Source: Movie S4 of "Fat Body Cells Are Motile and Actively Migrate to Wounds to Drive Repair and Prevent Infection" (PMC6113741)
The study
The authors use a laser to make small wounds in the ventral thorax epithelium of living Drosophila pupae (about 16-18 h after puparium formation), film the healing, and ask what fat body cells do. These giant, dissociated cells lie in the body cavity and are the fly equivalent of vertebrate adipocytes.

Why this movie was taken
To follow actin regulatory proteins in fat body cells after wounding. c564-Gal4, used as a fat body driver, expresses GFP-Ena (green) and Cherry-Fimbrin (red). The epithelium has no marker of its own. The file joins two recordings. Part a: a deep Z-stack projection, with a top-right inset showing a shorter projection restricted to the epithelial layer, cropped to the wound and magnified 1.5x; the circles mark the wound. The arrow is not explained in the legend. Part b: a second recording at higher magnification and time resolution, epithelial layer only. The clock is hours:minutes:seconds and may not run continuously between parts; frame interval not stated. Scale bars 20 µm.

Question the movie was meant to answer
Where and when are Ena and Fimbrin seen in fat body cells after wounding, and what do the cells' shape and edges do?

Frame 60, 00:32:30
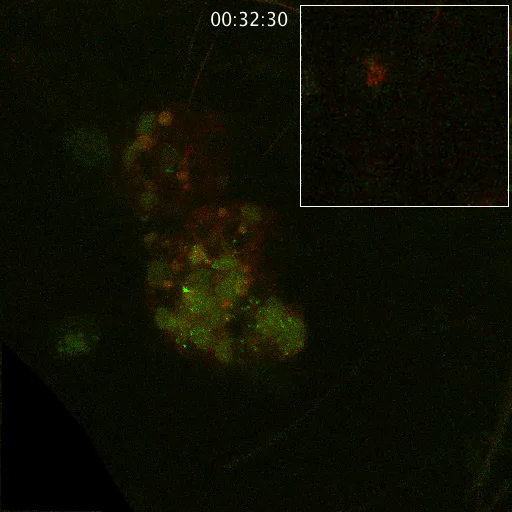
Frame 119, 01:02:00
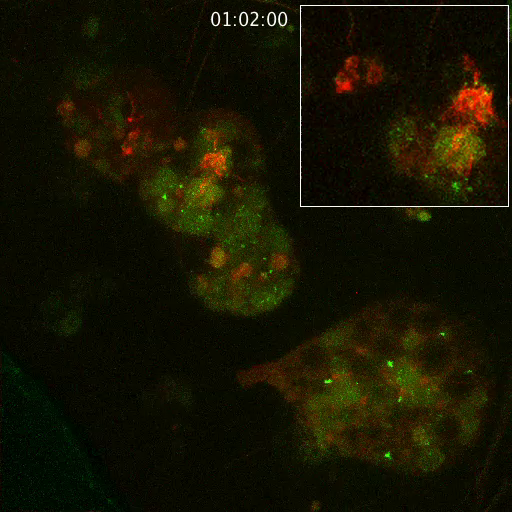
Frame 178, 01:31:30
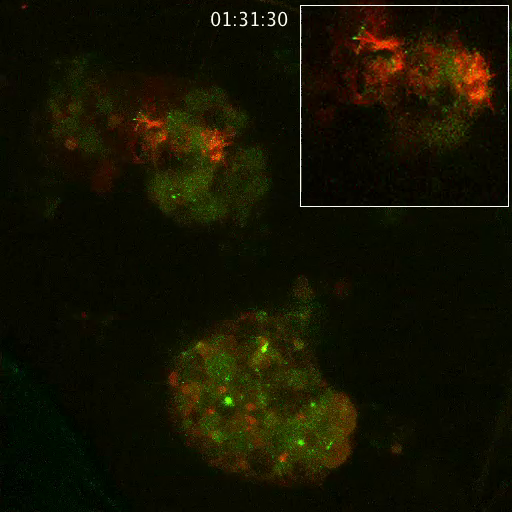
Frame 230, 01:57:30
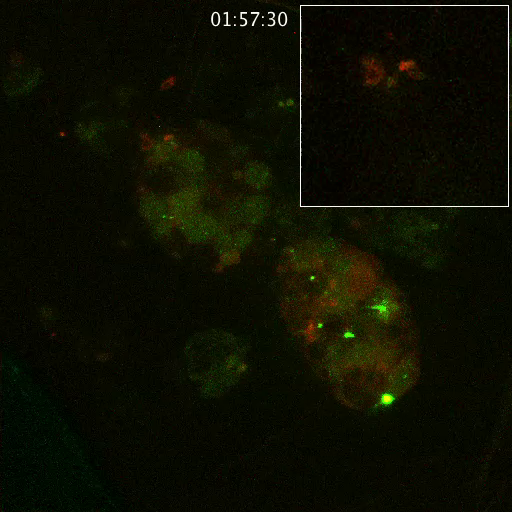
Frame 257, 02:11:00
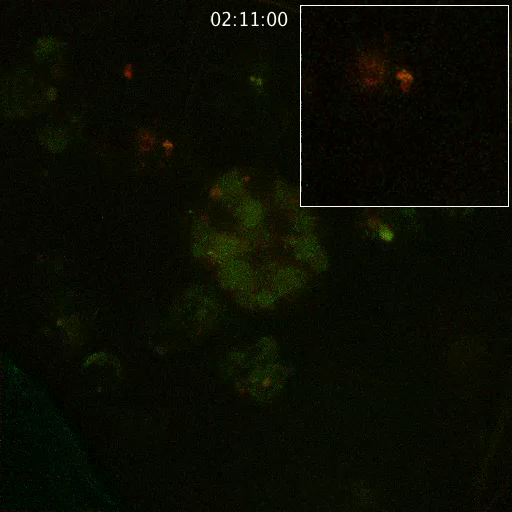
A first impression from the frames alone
The actin contact travels across the wound and condenses near its centre before being dismantled. Seen: the first fan forms at one edge of the wound inset at about 0:36-0:42. The contact then moves inward, spreads, splits into two foci, and by about 1:40 condenses into one rosette close to the centre of the original circle, after which it breaks up. Inference: the contact could be following a shrinking wound margin, so rosette formation might coincide with final closure. Alternatively the cell crawls over the gap regardless of closure, or contracts its own contact.

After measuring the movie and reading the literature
Fat cells' wound grip shrinks, then lets go
Two fly fat cells grip a skin wound with actin-rich edges whose footprint spreads, shrinks to a small off-centre patch and is dismantled by about 1 h 46 min; in a sister movie with visible skin a similar grip disappears late in healing, though whether the wound has closed by then cannot be read.

Two things are untested at the outset. The main movie has no epithelial marker, so closure of this wound cannot be timed, and nothing here tests cause. What follows rests on one wound (S4 part a) and one sister wound (S5).

In S4, Fimbrin enters the epithelial inset from its lower right at frames 67-72, spreads to 712 um2 at 81 min and falls below a tenth by 106.5 min. A ring-like rosette appears at 1:39-1:42. The cell is not merely leaving the imaged slab: fine-scale Fimbrin falls from 59.8 to 20.5 in the deep projection as well.

The history is not that of one travelling object. A second fat body cell adds its own contact on the left, so part of the inward shift is addition. The broad contact was nearer the circle centre (3.6 um) than the condensed one (4.6-6.4 um), and the brightest pixels show no net travel to the centre. One remnant lies near a spot present from early on.

S5 supplies an epithelial marker. Its tubulin rim moves from about 25 um at 49 min to 10-11 um at 91-103 min, and Fascin drops below half, a quarter and a tenth of peak at 81, 94 and 100 min, in the deep panel too and far beyond bleaching. So loss late in rim shrinkage is seen in 1 of 1 marked wounds. Three measurements cut against a tighter claim. The rim is still at 10-11 um when Fascin goes, and a central dark spot persists. The outer reach stays at 25-28 um until 97 min, so the contact does not follow the edge inward. And no rosette forms: 0 of 1 in S5, nor in part b.

The paper already states that lamellipodia stay in a ring around the closing edge until re-epithelialization is complete, shows it in Fig 5D, and plots closure beside cell departure in Fig 1I for 17, 11 and 11 wounds. Small wounds there close at roughly 135 min by my reading, later than the 106 min loss here, so lamellipodia may be dismantled before closure and before the cell departs. That is an inference across different wounds.

What remains is a single-case rosette before release, absent from the sister movie; five searches found no report of it. Testing it needs Fimbrin plus a junction marker in many wounds. As it stands, the finding is mostly the authors' own result.

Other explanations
Contact tracks the shrinking wound edge onto the centre: 25% for S4. For: outer radius falls 19 to 7 um. Against: S5 outer reach barely moves; S4 patch is off centre; n=1.
Contact contracts before release, independent of the edge: 20%. For: compact rosette in S4. Against: 0 of 1 in S5; no myosin marker.
Crawling over the gap regardless of closure: 10%. For: one-sided entry and advance. Against: S5 contact sits around the margin and fades in place.
Cell apex leaving the slab as the whole cause of the loss: 10% (lowered). For: inset granule signal also dims, green mean 23 to 11 over 88-106 min. Against: fine Fimbrin is lost in the deep projection in parallel. It may still contribute to the shrinking outline.
Drift, bleaching or splice as the cause: under 5%.
(These overlap and need not sum to one.)

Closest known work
PMC6113741 (opened: passages, Figs 1, 3, 5, S4): same movie and same main conclusion, ring of lamellipodia until closure, then departure. Left as new: only a time course of contact area in one wound, a compact off-centre rosette in that wound, and its absence in S5.
PMC12148041 (opened, passages): fat body cell random-walk swimming without wounds, no front lamellipodia; wound contact and release not addressed in the passages read.
Five searches returned no other report of a fat body contact condensing before release.

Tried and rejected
Single travelling contact: rejected, two cells.
Slab exit as whole cause: rejected by the deep-projection measurement, which was run after the first draft.
S5 dark-hole segmentation and first-crossing edge: unreliable, since tubulin-labelled cells and debris fill the hole; replaced by radial rim peak, whose search is confined to 8-30 um, so it cannot detect full closure. Its values wander after 109 min (7.9 to 19 um).
Spearman rim v outer reach 0.72, rim v inner limit 0.37, 50-108 min: trending series with little change in reach, so not taken as tracking.
Bright-threshold centroid is 5.9-7.4 um off centre at frames 135-160 and 6.0-8.1 um at frames 180-205: no net travel to the centre by that measure.
Part b: area stays 41,000-48,000 px with no shrinkage while the centroid wanders.
S2 frames show cells departing in the 3 h range in that wound; no actin marker, so contact not measured.

